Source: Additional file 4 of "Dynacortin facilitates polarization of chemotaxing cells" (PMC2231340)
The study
The authors deplete dynacortin from Dictyostelium discoideum cells with a hairpin (RNAi) plasmid and compare cell shape, movement and protrusions with control cells during chemotaxis towards cAMP; they also study dynacortin and actin in vitro.

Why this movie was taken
It is the control recording for the Ax2 strain. The cells are wild-type Ax2 carrying the empty vector, so they still have dynacortin. They were starved in buffer for 1 h, then pulsed with 50 nM cAMP every 6 min for 4 to 6.5 h (exact time for this movie not stated). A micropipette (the needle, entering from the left) releases 1 µM cAMP. Single panel, differential interference contrast (DIC), 40x objective; no fluorescent marker, grey levels show only shape and relief. Frames are 5 s apart; recordings were about 20 min. No clock or scale bar; the paper's image analysis implies about 0.31 µm per pixel, if the file is at the original scale.

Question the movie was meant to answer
What shapes do control cells take, and how, if at all, do they move, when a needle releases cAMP nearby?

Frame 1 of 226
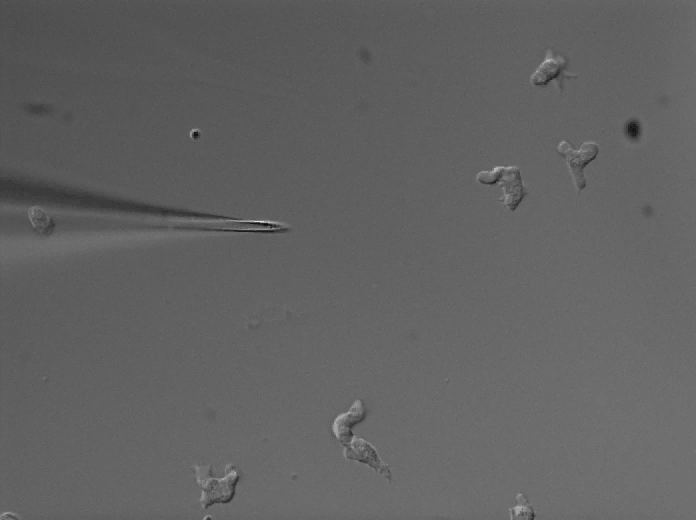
These are Dictyostelium amoebae that starvation and cAMP pulses have pushed into the aggregation programme, in which solitary cells normally find one another by following cAMP. From other work, the receptor cAR1 senses the gradient and signals through G proteins to Ras, PI3K and Rac. Arp2/3-driven actin assembly then pushes out a pseudopod on the side with more cAMP, while myosin II contracts the rear and restrains the flanks. Cross-linkers such as dynacortin, still present in these controls, help set how stiff or deformable the actin cortex is. The needle supplies an artificial source, so the movie tests whether cells with a normal cortex choose one front and hold it toward the tip.

At this moment the cells are scattered and share no common axis. Several have more than one protrusion: one beyond the tip forks into two rounded lobes over a narrow stalk, probably its tail; its neighbour is bent, with one lobe toward the needle; and another below the needle carries several projections. The long, sinuous body below the tip tapers away from it and may be two cells in head-to-tail contact, as in early streams. The cell beside the shaft is compact. Competing pseudopods would fit cells not yet committed to the gradient, but one frame cannot show movement.

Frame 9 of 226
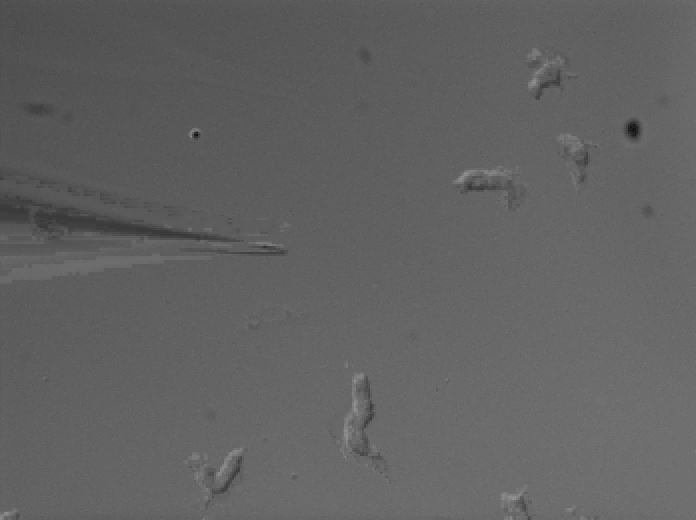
The amoebae are resolving their competing pseudopods, and the arms that grow are mostly those facing the needle. Within 40 s the bent cell beyond the tip extends its needle-side lobe by roughly 8 µm, if the scale holds, and begins to straighten. The amoeba below and left of the tip lengthens the arm pointing toward it. The sinuous body straightens and its leading end advances about 9 µm toward the needle, but whether it is one cell or two is still unclear. The uppermost cell pushes out a blunt lobe roughly needle-ward and a smaller one away from it, while the forked cell loses its clear two-lobed shape without yet advancing.

Probably Ras/PI3K signalling and Arp2/3-driven actin assembly are being concentrated at the up-gradient arm, while myosin II suppresses its rivals. Existing arms are extended and straightened, so orientation here comes partly from selection among protrusions; in other work on shallow cAMP gradients, pseudopods that were kept pointed closer to the source than those withdrawn (PMC2729408). Compression leaves ghost edges, so retraction of tails and fine projections is uncertain. The needle also shifted late, mainly after most of this growth, so the response reflects its earlier position.

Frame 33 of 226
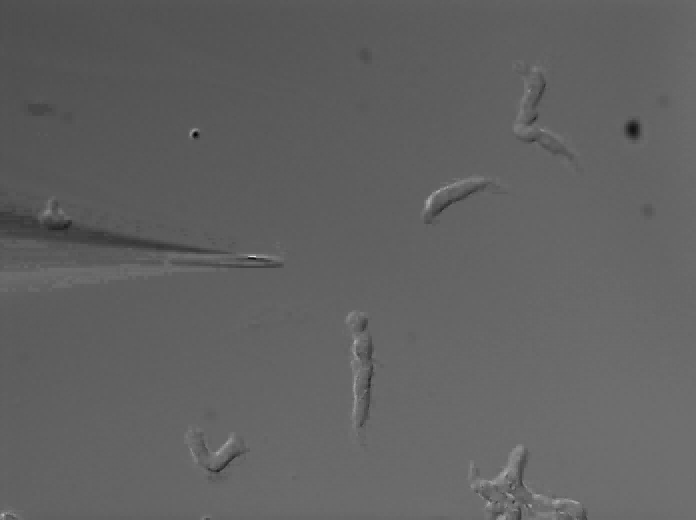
Most of the amoebae are now polarised and crawling, each led by a dominant front. Over 120 s the cell nearest the tip pulls its bent rear into a tapered tail, advances about half a body length and curves its front roughly needle-ward. It steers by bending an established front, probably through biased actin assembly there with myosin II drawing up the rear. The tandem body below also advances; its persistent waist favours two cells head to tail, though their boundary is unproven.

The forked cell resolves into one front, and its stalk becomes the tail, as suspected. It comes closer to the needle only obliquely, heading for the uppermost cell, which it meets front to front, perhaps guided by cAMP from that neighbour, or by chance. Amoebae entering from below gather in a cluster that extends a stout projection.

The V-shaped amoeba qualifies the earlier account of selection: its left arm regrows, both arms persist and its base advances only about 7 µm, so its competition remains unresolved.

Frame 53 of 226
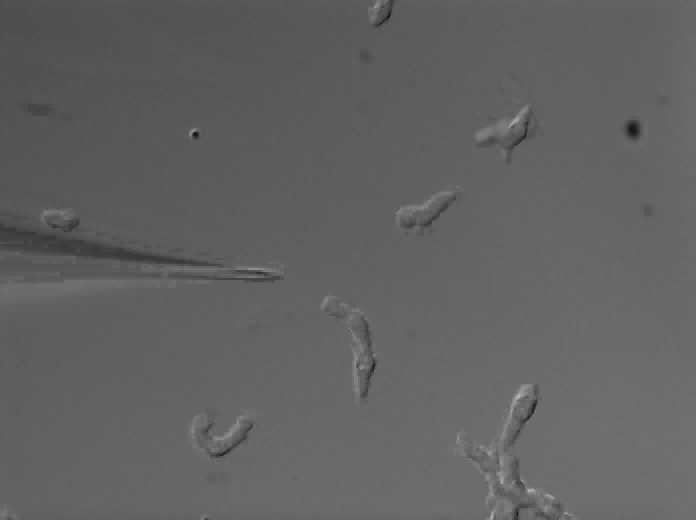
The amoebae are now steering rather than choosing a first front. The leading end of the tandem body bends toward the tip and advances about 9 µm in 100 s, while its rear follows by about 8 µm, probably through actin assembly ahead and myosin II contraction behind. The amoeba beyond the tip draws its rear up faster than its front advances, so it shortens, and its front broadens with small side projections, perhaps a fresh search for direction.

The two colliding amoebae do not simply keep their old headings: they overlap, draw in their long tails and extend new lobes. An arm facing away from the needle, perhaps the upper cell's own body, swings about for some 25 s before it is drawn in; only by the end does the largest lobe point roughly needle-ward. Contact may have weakened the old fronts and let the needle's signal compete, but their outlines cannot be separated.

The cluster's stout projection becomes a bulb-headed, narrow-necked arm about 19 µm longer, probably a cell crawling out, though not directly toward the tip; a thinner arm points more needle-ward. The V-shaped amoeba creeps forward with both arms intact, so rival fronts can coexist for minutes.

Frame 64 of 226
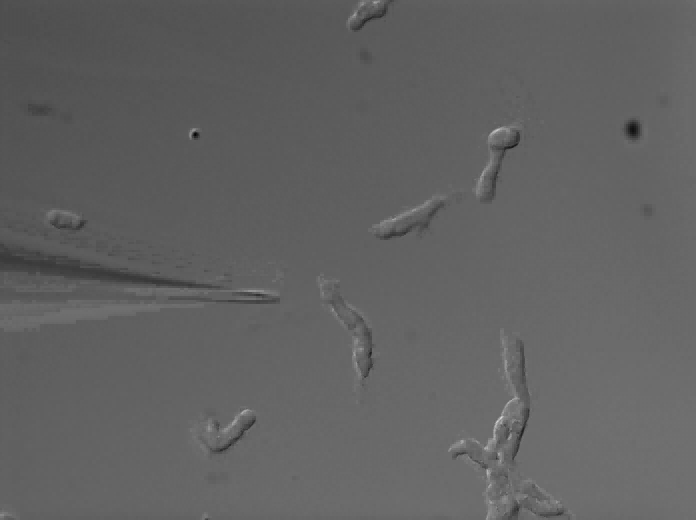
The V-shaped amoeba nearly breaks its deadlock: within about 35 s its left arm shrinks to a stub, leaving the arm nearer the tip as the only large front. That arm scarcely lengthens, so polarity comes from losing the rival, perhaps through myosin II contraction or loss of Rac-driven actin assembly there.

The amoeba beyond the tip slims and advances needle-ward, while its side projection stays nearly fixed over the substrate and slips back along the flank, a failed competitor to the main front. The tandem body's two ends advance together; the needle's main shift comes only at the end, too late to explain this.

The colliding pair becomes a rounded, smooth body with one long lobe, which swings from its earlier needle-ward heading toward the tail of the amoeba ahead. It could be following cAMP released there, as in natural streams, though contact is not visible. The cluster's bulb-headed arm stretches into a slender body with another rounded body behind it, supporting a cell crawling out.

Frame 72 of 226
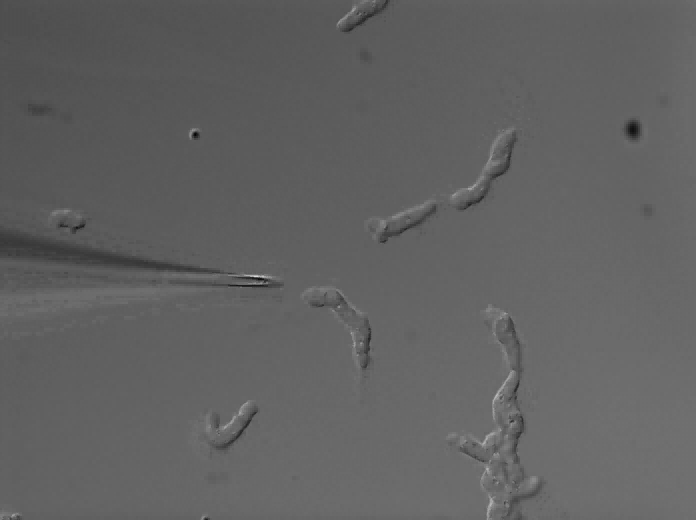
The amoebae are lining up head to tail, so cells near the needle are probably acting as relays as well as followers. The collided pair uncurls: its rounded rear stretches into a second elongated body behind a waist, most likely two cells in file. The leading lobe advances about 9 µm toward the tail ahead, leaving only a narrow gap. In the cluster, the rounded body also extends a pointed front to the tail of the slender leader, which bends needle-ward. From other work, the cAMP-making enzyme ACA is enriched at the cell's rear and streaming depends on that enrichment (PMC5445419), which would explain this following; adhesion may help.

The tandem body turns its front sharply to the tip, mostly before the needle's late shift, and the rear trails less, so it steers by bending the existing front. The amoeba beyond the tip absorbs its side projection and shortens as its front broadens.

The V-shaped amoeba still keeps its left stub while the favoured arm lengthens modestly.

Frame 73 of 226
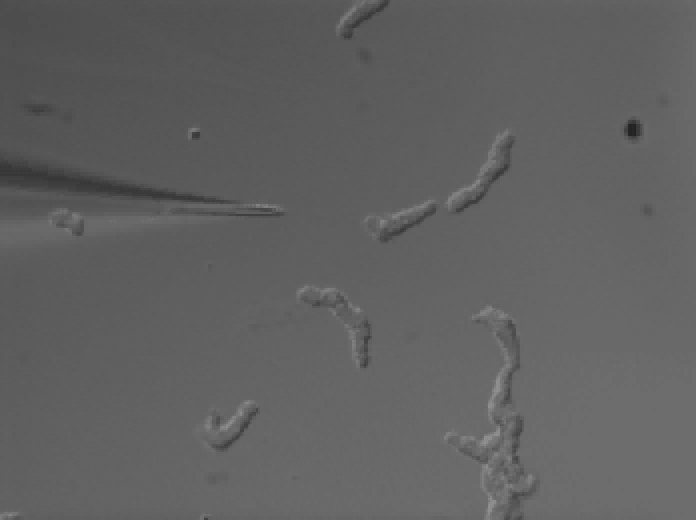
The source has moved rather than the cells: within 5 s the needle tip shifts about 22 µm, if the scale holds, away from the tandem body and toward the level of the amoeba beyond the tip. The tandem body, previously almost at the source, is now about 25 µm from it, and no front has yet clearly turned toward the new position. In other work cAMP diffuses this far and Ras and actin respond within seconds, but visible turning usually takes longer. This lag therefore probably reflects the time needed to rebuild a front, and makes the next minute a test of steering.

The cluster's leader pushes a thin projection about 4 µm sideways, broadly needle-ward, continuing its earlier bend. The compact cell beside the shaft changes outline, perhaps by extending a lobe. With the ghost edges largely cleared, the V-shaped amoeba's left stub remains, so it is real, and the file near the tip keeps its narrow gap.

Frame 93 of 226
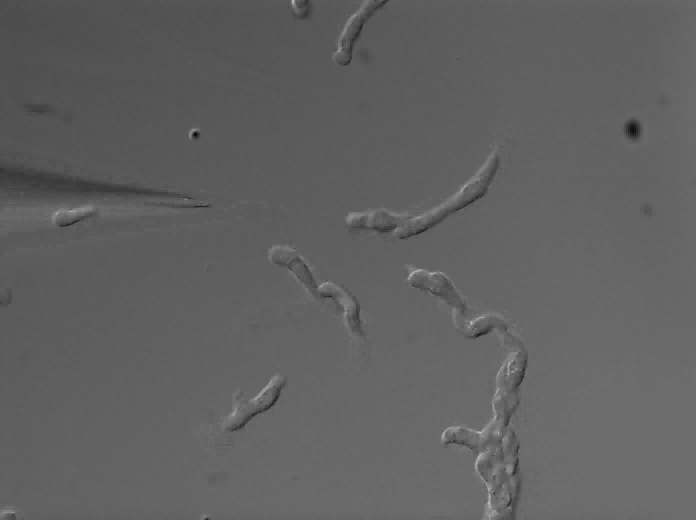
The amoebae pass the steering test: established fronts re-aim quickly and pull followers along. The needle retreats roughly another 23 µm within 15 s, yet over the same time the tandem body's leading end has already raised a lobe toward the source's side. It then advances, for a total of about 15 µm by 100 s, so rebuilding a front takes seconds, probably through a new patch of Ras-driven actin assembly beside the old one.

The cluster's leader turns its sideways projection into a broad front and covers about 24 µm. Its follower rounds the same bend rather than cutting across to the needle, which favours guidance by the leader's tail through relayed cAMP, adhesion or both. The cluster itself draws out into a column, although a blunt side arm persists.

Beyond the tip, the follower closes the gap and overlaps its slower leader's tail. The tandem body now shows a rounded front hooked against the leading cell's tail, strongly supporting two cells. The V-shaped amoeba shrinks its left stub to a spike and moves as one polarised body, with its base following.

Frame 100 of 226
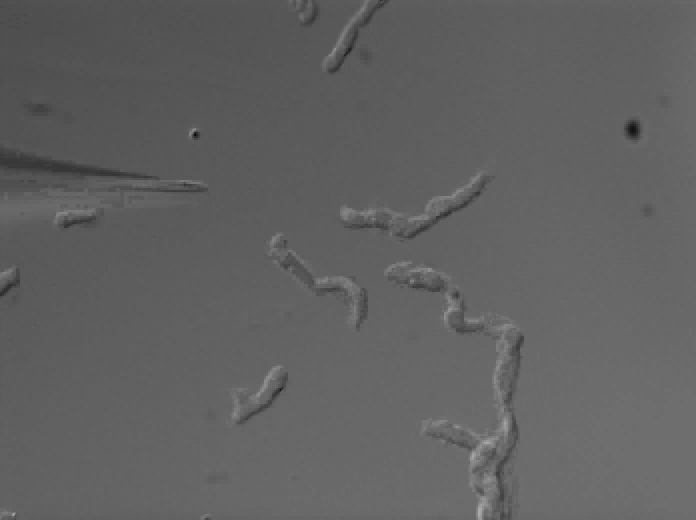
The amoebae keep closing on the source as linked files, but the cells within each file advance unevenly. Beyond the tip, the leader gains only about 2 µm in 35 s while its follower draws up its tail by roughly 7 µm, so the follower shortens and kinks behind the slower cell. Myosin II is probably contracting its rear while its path forward is obstructed. The cluster's leader advances about 7 µm needle-ward, and its follower's bend sharpens as it keeps tracing the leader's route.

The cluster's side arm also extends about 7 µm, broadly needle-ward. It may be another cell leaving the column, so the needle's gradient can still compete with the pull of the file; its base is not resolved.

The V-shaped amoeba's base reaches its stub, which has hardly moved over the substrate, suggesting an adherent, failed front being absorbed into the rear. The tandem body's front rises about 3 µm, only partly toward the slowly drifting tip. Coarser compression makes small surface bumps unreliable here.

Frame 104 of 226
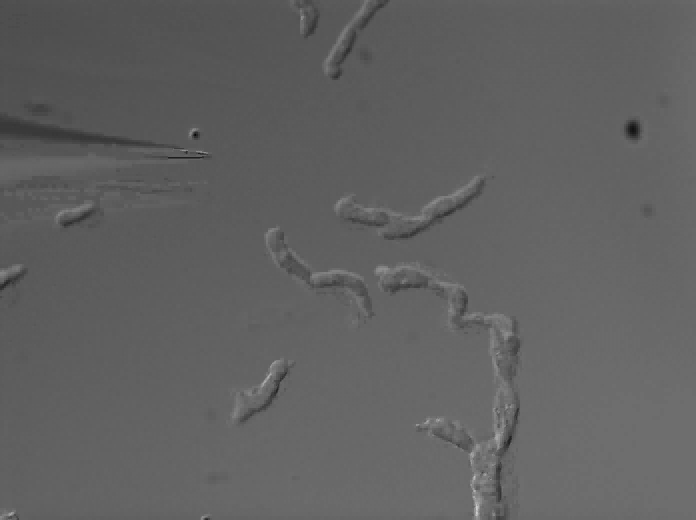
The amoebae keep creeping forward with polarity unchanged. Most leading fronts gain only 2-4 µm in 20 s, if the scale holds, or about 6-12 µm/min, within the range known for *Dictyostelium*, which can reach 20 µm/min (PMC5445419). The needle shifts about 10 µm in the last 5 s, too late to explain these advances.

Beyond the tip, the follower is no longer simply blocked: its kink smooths as its front slides roughly 4 µm alongside the leader's tail, so it probably finds a path beside the cell rather than stopping at contact. The leader's front broadens and tips upward, as if testing a new heading. In the column, a waist between bodies moves forward about 10 µm, suggesting that cells behind are also crawling along it.

The V-shaped amoeba lengthens slightly, but its front points toward the tandem body's tail rather than the needle, perhaps drawn by relayed cAMP. That tail swings sideways only at the end, possibly releasing its grip, though residual ghosting makes this uncertain.

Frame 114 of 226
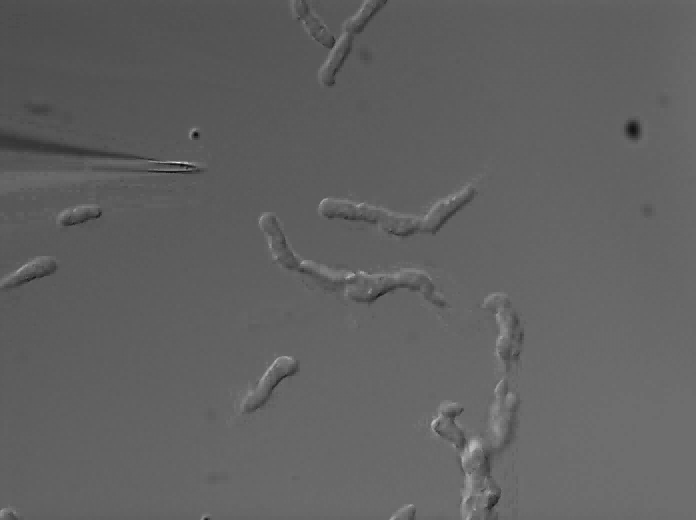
The amoebae reorganise their files: the column's leader joins the tandem body's tail and breaks from its own follower. The tandem body's tail swings up and straightens within about 10-15 s, confirming a moving rear, and the leader's front meets it. The leader advances roughly 9 µm and, within about 35 s, draws its own tail clear. A gap of about 12 µm opens behind it, while the former follower's front blunts rather than crossing at once. Relayed cAMP and adhesion may both promote joining, but the link to a follower is evidently weak enough for rear contraction to break.

The column also begins to fail farther back: from about 30 s the body behind the former follower loses focus and is left on little more than a thread, so it is probably lifting off the substrate. The side arm withdraws its tip about 5 µm and splits into two lobes, losing its single front. The V-shaped amoeba hauls in its rear while its front hardly advances, ending slender and single-fronted.

A cell coming from the shaft side advances about 10 µm broadly toward the tip, and another meets a file's flank above, so recruitment comes from several directions.

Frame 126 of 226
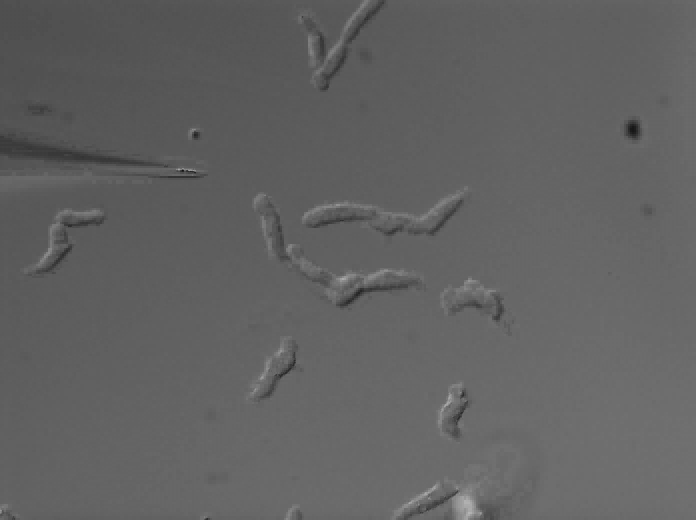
The column comes apart as cells lose hold of the substrate. The already blurred body behind the former follower swings away from it and fades within about 35 s, and the end of the column that carried it blurs too and withdraws by about 15 µm, while separate cells nearby stay sharp. Several bodies have therefore probably lifted out of the focal plane on cells still attached below, their adhesion perhaps too weak. The side arm is left standing alone, confirming a separate cell; its two lobes draw together into a front pointing only broadly toward the needle. The former follower, freed at its rear, turns sharply and advances its front about 12 µm toward the departed leader, narrowing the gap to roughly 7 µm without contact. Relayed cAMP could guide this, though the needle lies broadly the same way.

A new file forms near the shaft: the lower amoeba swings its front about 12 µm to the compact cell's end. Beyond the tip, the leading front dips toward the tandem's leader rather than the needle, perhaps another response to a neighbour. The second tandem cell's distinct rounded front further supports two cells.

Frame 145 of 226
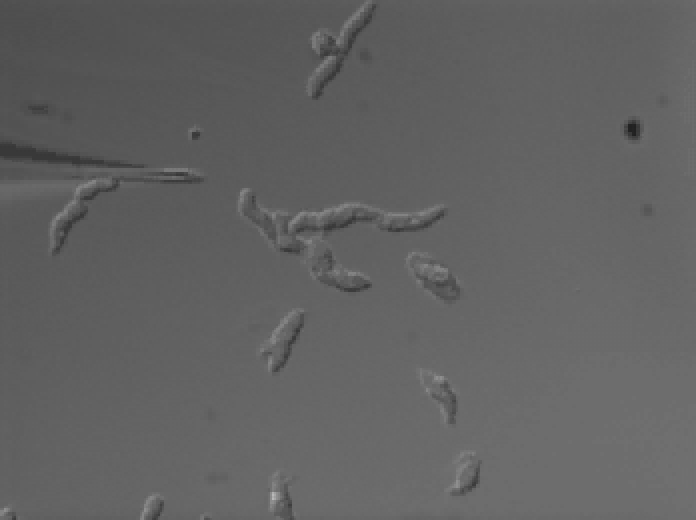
The separate files are merging into a branching stream while the source stays almost still. Beyond the tip, the file's front gains only about 5 µm in 95 s, yet it meets the tandem pair near their junction. The tandem's second cell bends upward, and the joined column leader hauls its tail in by roughly 17 µm. Relayed cAMP plus adhesion probably holds this junction, though overlapping outlines hide individual boundaries.

The former follower instead loses its slender form: it broadens, then becomes an oval that still advances about 14 µm without catching up, as the column leader's tail recedes faster. Losing contact may relax its elongation, but it has not stopped directed movement. The side-arm cell flares its front into short lobes before narrowing again, still needle-ward.

In the uppermost file, one cell retracts its free arm and rounds against a neighbour's flank while the file slides past. The lifted cells do not return to focus; a separate amoeba from below advances into the space they left.

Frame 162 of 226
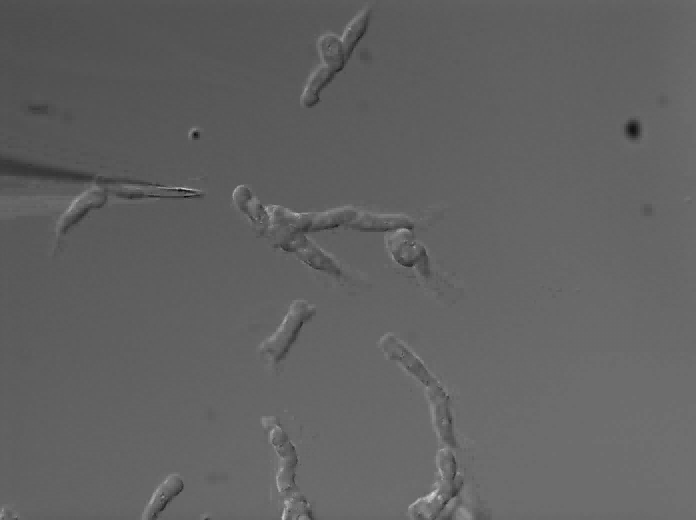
The amoebae rebuild a file from below while the central stream compacts. Of the two separate cells in the old column, the front one stretches into a slender body and advances about 16 µm needle-ward. The one behind reaches its tail within about 45 s, and further bodies arriving from below join on. The leader elongates while cells behind catch up, so the file is probably re-formed by relayed cAMP and adhesion at cell ends.

Near the tip, the leading front creeps forward only slightly, but both trailing tails draw in, consistent with myosin II hauling up rears behind a crowded front. The former follower broadens into a rounded head with a narrow tail and meets the upper branch's retreating end, so it lost its slender shape but not its polarity.

A front entering from below swings from side to side and forks, then ends as a single arm whose tip has lost focus, so it may be raised off the substrate. The lone amoeba with the forked rear only flares its front, barely advancing: polarity alone does not ensure progress. The upper flank cell stays rounded.

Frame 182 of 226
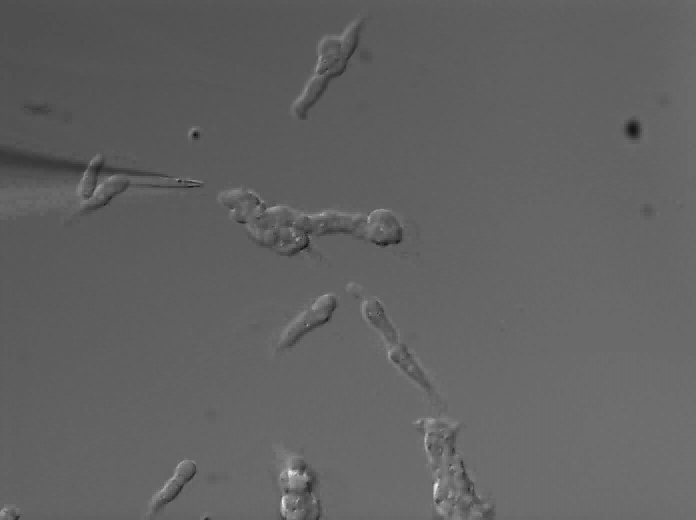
The central stream contracts into a compact mass while the file rebuilt below it divides again. Near the tip, the leading front gains only about 5 µm in 100 s, but the lower tail is drawn fully into the crowd and the former follower joins the upper branch, hauls in its own tail and rounds into its end. Rear contraction by myosin II with continued cell-cell adhesion would explain this. Beside the shaft the file loses its order: the compact leader swings across the shaft, off its tip-ward heading, and its follower's front passes alongside it.

Below, the first two cells stay linked and advance about 17 µm, faster than the group behind. That group's front briefly forks, then flattens into a ragged edge as the pair's tail thins and a gap of a few µm opens; a fine thread might still bridge it.

The entering file fares worse: its front swings sharply sideways within 15 s, then collapses into a bright, blurred body, probably piling up or lifting off poorly attached. The lone amoeba finally absorbs its forked rear and moves, turning away from the needle toward the approaching pair, perhaps following relayed cAMP.

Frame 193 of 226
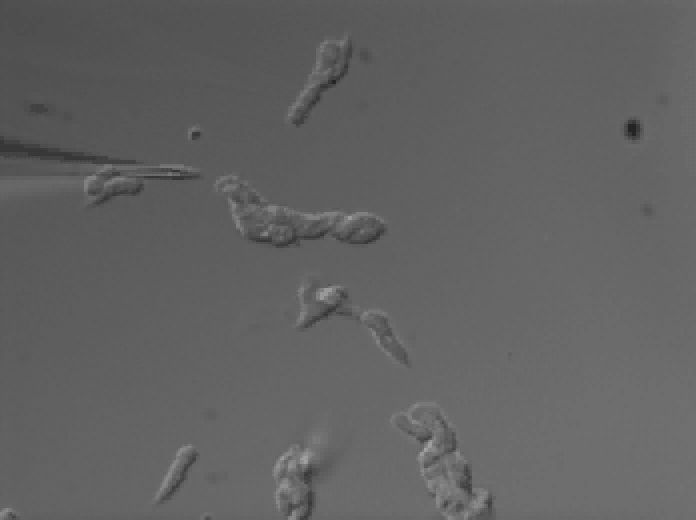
The lone amoeba and the oncoming pair meet front to front, and their polarity is renegotiated at the contact. Within 10 s the pair's leader bridges the gap; over the next 15 s the lone cell sprouts a lobe sideways, broadly needle-ward, while its old front stalls and its tail draws in. Contact probably weakens that front and lets actin assembly start at a free edge, as may have happened in the earlier collision. The leader then gathers into a bright, thick body at the junction, perhaps mounting the other cell. Only a thin neck joins it to its follower, whose tail retracts by roughly 14 µm.

No thread now bridges the gap behind, which has widened to about 13 µm. The group left there re-forms two blunt lobes from its ragged edge, so losing contact did not stop protrusion.

In the entering file, a blurred projection rises and swings sideways within about 25 s, favouring a body loosely held above the substrate. The central mass keeps compacting: its trailing cell gains about 5 µm while the leading end narrows and tips toward the source. Residual ghost edges make the exact timing of tail retraction uncertain.

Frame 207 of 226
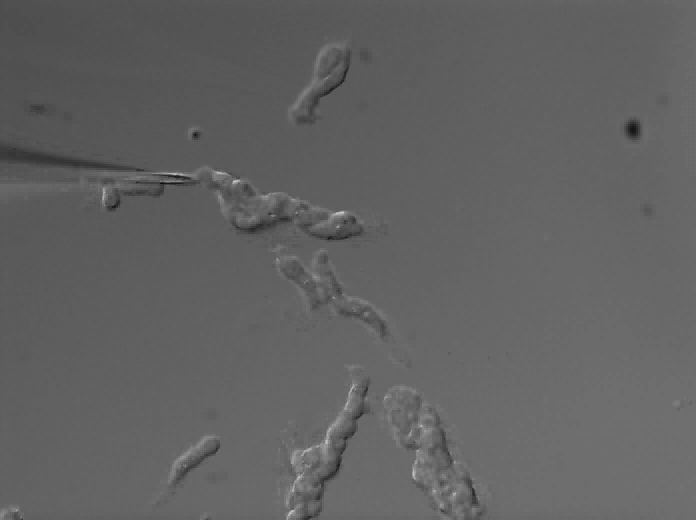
The entering file recovers its footing. Its raised, blurred front becomes a sharp arm by about 20-25 s and then gains about 14 µm in 45 s, broadly needle-ward, while the rival arm is absorbed. The front probably swung down and re-adhered, giving actin assembly traction, so the earlier "collapse" was temporary and the lifting reversible.

At the head-on contact, the lone amoeba's sideways lobe becomes its new front and extends roughly needle-ward, while the old front is drawn in. The cell mounted on it rounds up, then descends and pushes out its own slender lobe beside it. Contact has redirected the lone cell, and the needle's gradient may be aligning its new front; whether the second lobe will lead its cell is not yet clear. Their follower stays joined, shortening its rear.

The central stream's leading end reaches the needle tip as its tail draws in about 7 µm, more gathering around the source. The group left behind merges its two lobes into one broad head. The slender amoeba at lower left bends its front toward the revived file, possibly following relayed cAMP.

